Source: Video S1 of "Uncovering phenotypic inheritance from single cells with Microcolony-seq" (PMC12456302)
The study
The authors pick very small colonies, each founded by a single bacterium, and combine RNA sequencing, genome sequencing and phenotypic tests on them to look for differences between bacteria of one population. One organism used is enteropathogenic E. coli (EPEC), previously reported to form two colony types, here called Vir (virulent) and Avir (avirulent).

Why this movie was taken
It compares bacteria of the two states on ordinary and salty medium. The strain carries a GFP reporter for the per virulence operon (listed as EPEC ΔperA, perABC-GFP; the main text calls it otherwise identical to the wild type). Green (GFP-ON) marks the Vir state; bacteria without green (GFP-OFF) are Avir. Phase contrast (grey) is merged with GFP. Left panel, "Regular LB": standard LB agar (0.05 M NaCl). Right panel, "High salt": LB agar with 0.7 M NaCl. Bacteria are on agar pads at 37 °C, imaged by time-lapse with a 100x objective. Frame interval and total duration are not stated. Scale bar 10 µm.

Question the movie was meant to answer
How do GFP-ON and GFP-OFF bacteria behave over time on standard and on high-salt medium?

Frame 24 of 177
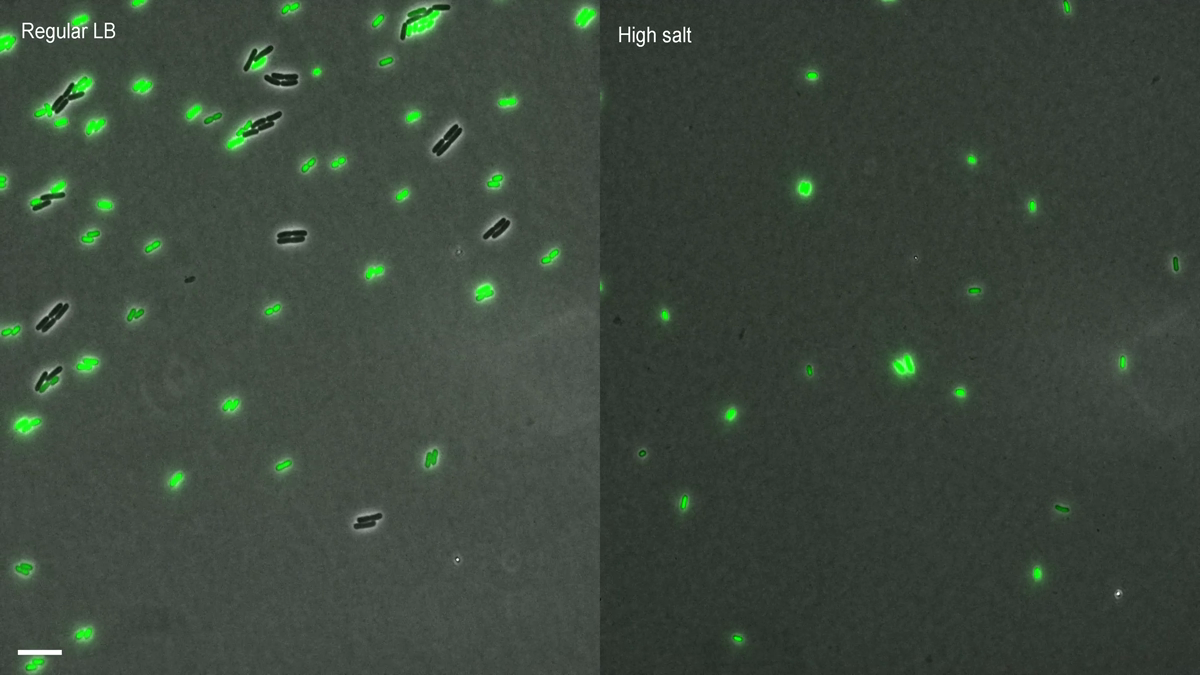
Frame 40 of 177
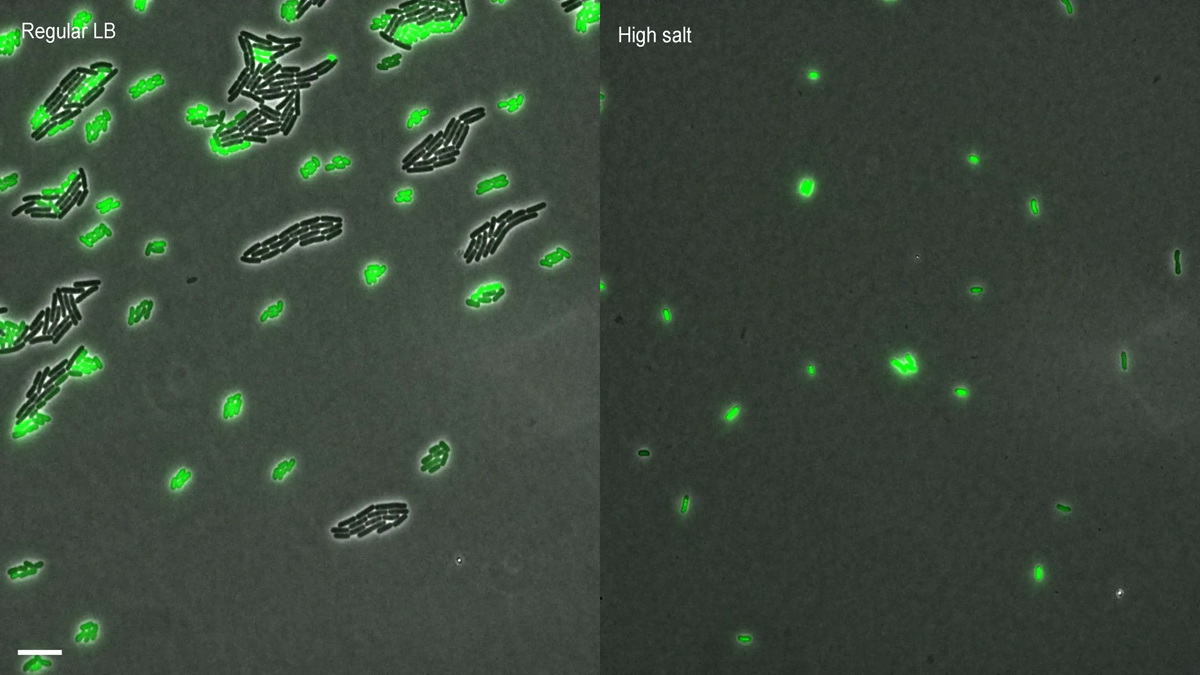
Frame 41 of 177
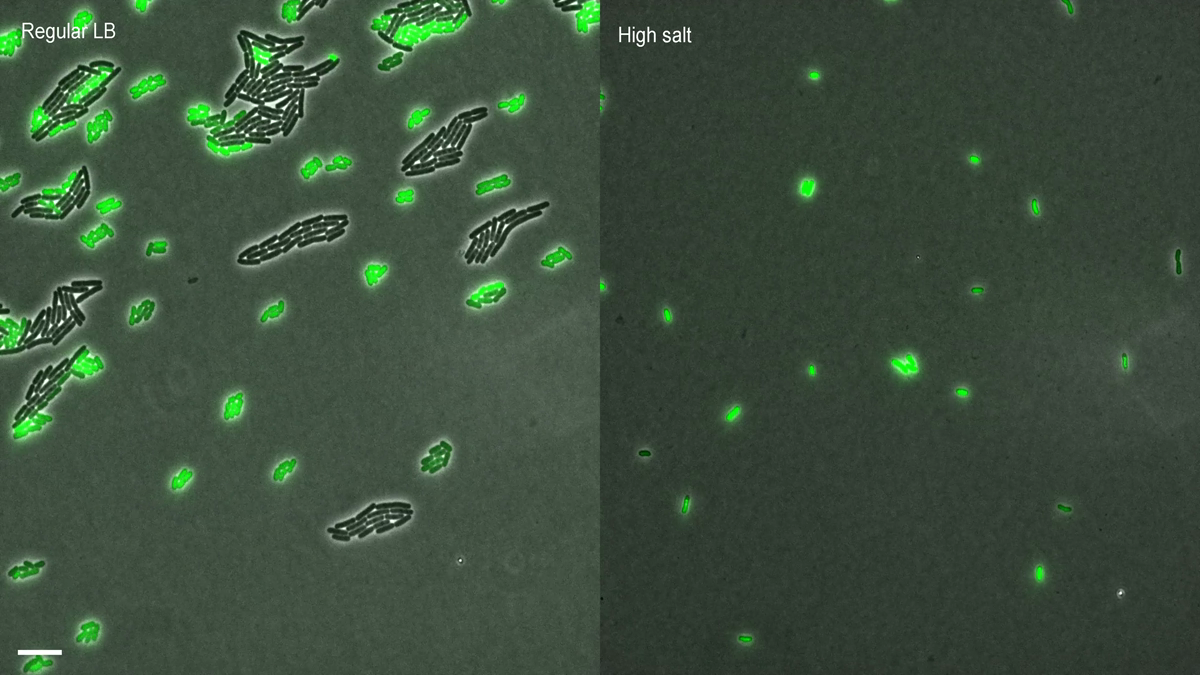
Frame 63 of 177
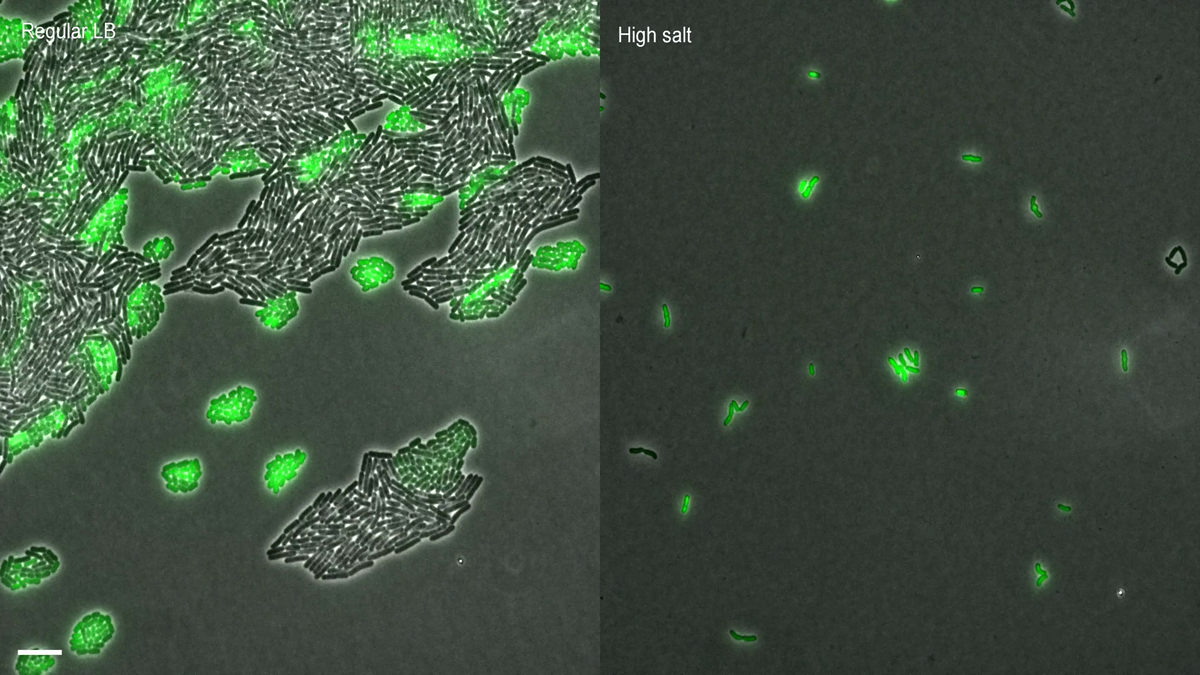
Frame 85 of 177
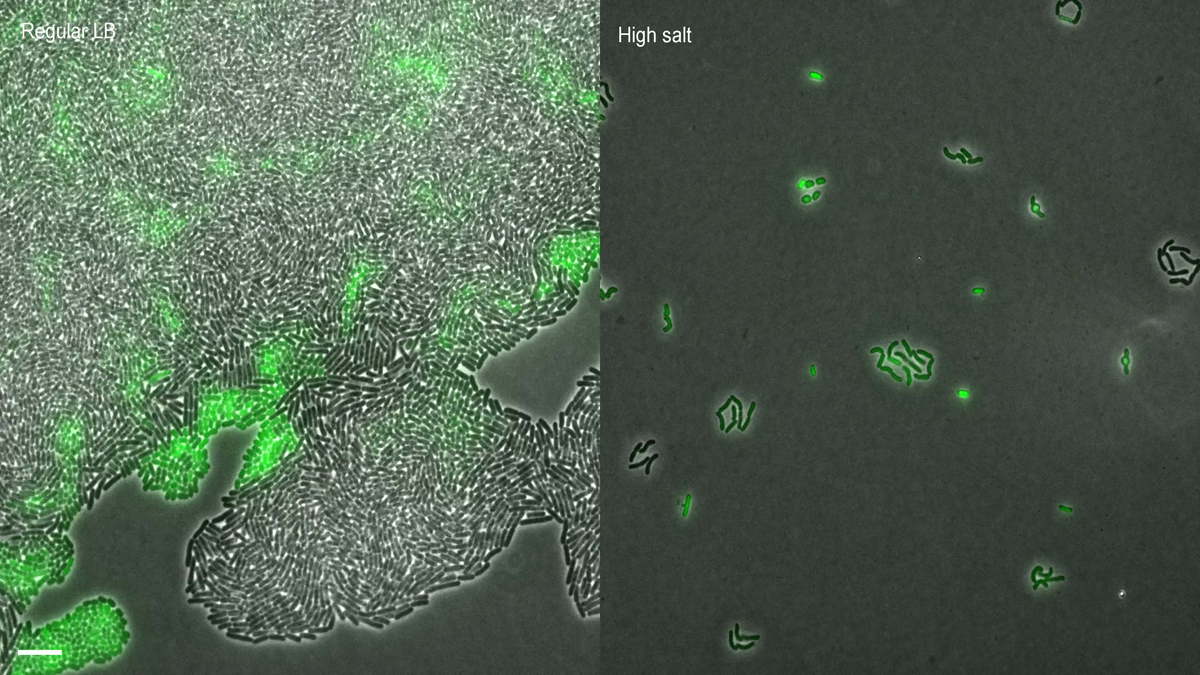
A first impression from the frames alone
Some GFP-positive lineages hold an intermediate reporter level, with longer cells and growth close to Avir. At least two GFP-positive lineages remain clearly dimmer than Vir neighbours over several divisions, without becoming dark. The isolated one keeps a fairly uniform intermediate level even after it joins Avir cells, and its area keeps pace with the Avir colony. Notes 3 and 5 found that it still adds GFP. A two-state memory predicts bright or dark, so an intermediate output that is inherited for a while suggests a graded state, a slow transition, or different reporter copy number. Level, growth and cell length change together in these lineages.

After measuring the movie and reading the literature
Some dim virulence-reporter bacteria keep making reporter
On ordinary medium, three of the four dimmest families among 20 tracked families of gut bacteria with a green virulence reporter more than doubled their total reporter while growing, so they were not simply diluting it; one stayed nearly even and two became uneven.

What failed comes first. Only one of four dim families holds its level nearly evenly; two become uneven and one is lost early. The even one, D1, does not keep pace with avirulent bacteria. Cell length could not be measured, and plasmid copy number and raw intensities are not available.

EPEC's per operon is described as a memory switch with virulent (GFP-ON) and avirulent (GFP-OFF) cells. The first reader saw families on ordinary LB that were neither bright nor dark. I separated green from phase contrast and tracked colonies from frame 1. Nearly all green cells start saturated, so early brightness cannot be ranked. Of 20 usable green families, four are below 100 units at frame 40, the rest between 122 and 194.

Are the dim ones off and merely diluting old GFP? For three of four, no. D1's area rose 15.8-fold and its total GFP 2.95-fold; family 43 rose 14.8- and 6.1-fold, family 36 5.5- and 2.3-fold. Family 10 and the probable second lineage of the claim, 18, are ambiguous. The high-salt panel is an internal control: three of three families measured there gain no GFP while they grow, and the two fitted dilute with slopes near -1.

D1 is still falling at frame 55, though its patch changes little between frames 59 and 74; a plateau fit before merging was too low. It grows at about 0.09 per frame, between other green families (0.065) and avirulent ones (0.104-0.120), and drops from 0.58 to 0.30 of its neighbour's area. The other three dim families grow like virulent ones, and level does not predict growth (n=20). In family 43 one end rises from 83 to 116 while the other falls from 73 to 58; family 36 also grows uneven, and bright families do so more weakly.

The simplest reading is unequal, slowly changing output, with slow exit from the ON state. That is inferred. The cause is untested: the earlier paper on this strain places perABC-gfp on a low-copy plasmid complementing a perA deletion, so copy number is a live rival. A true third state would rest on D1 alone.

The source paper's text treats cells as ON or OFF; Figure 2B shows dim and bright cells without comment. Figure S5 was read only as a legend. The nearest paper opened, PMC5295817, already reports bimodality, slow switching and faster growth of OFF cells. What remains new is small: reporter production in three dim families and uneven branches in two. Raw images, more fields and per-lineage copy number would decide it.

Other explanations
1. Passive dilution after a full OFF switch. For: concentration falls early in every dim lineage. Against: total rises 2.3-6.1x in 3 of 4, while 3 of 3 high-salt lineages do not gain. Under 5% for D1 and 43; not excluded for 10 or 18.
2. Residual mRNA or GFP maturation. For: could add GFP early. Against: D1 total rises from 23.7k (frame 31) to 60k (frame 55), mostly late. About 5%.
3. Display scaling, clipping, bleaching, focus or spill light. For: compressed merged video, saturated start. Against: high-salt control falls almost in proportion to growth, Avir reads zero, bleaching lowers totals. The high-salt totals fall by roughly a quarter to a third over the run, so conservation is not exact, but the error is in the conservative direction. About 5%.
4. Plasmid copy number within a single ON state. For: reporter and switch share a low-copy plasmid. Against: unequal sister branches need copy number to change within the lineage. Untested. About 35% as a main contributor, overlapping the preferred reading.
5. A heritable third per state. For: D1, even and intermediate in growth. Against: 1 of 4 dim lineages; 2 of 4 become uneven; no gap in levels; no level-growth correlation (n=20). About 10%.

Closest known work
Nearest opened: PMC5295817 (Ronin 2017, same lab). Same: the reporter construct, bimodal per expression, GFP-OFF cells larger and faster-dividing, slow switching both ways on LB. Left as new: in 3 of 4 dim lineages production rather than dilution, and uneven branches in 2 of 4; neither is in the passages read (its figures were not viewed).
PMC7909444 (Salmonella SPI-1/flagella; opened): growth resumes after switching OFF; other organism, no intermediate plateau in the passages read.
PMC10359894 (mar lineage memory; not opened, opening of abstract only): lineage monitoring of operon memory.
PMC3145796 (TTSS-1 growth cost; not opened, opening of abstract only).

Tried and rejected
Passive dilution: rejected for 3 of 4 dim lineages, not for 10 or 18. Level-growth link: none (rho=-0.14, p=0.55, n=20; without D1 rho=0.00). Exponential-plus-plateau fits: D1 plateau 7.8, below the 26 measured, which speaks against a firm plateau before merging; lineage 10 gave a negative plateau with large error; lineage 43 gave 53. Cell length: outlines fragmentary. Avir colony 52 tracking breaks after frame 48, and Avir rates for frames 40-52 follow merging; neither used. Lineages cut by the frame edge or founded by mixed pairs (such as 55, 40, 46) excluded. Lineage 39 lost GFP abruptly and stopped growing, a probable death and unrelated.

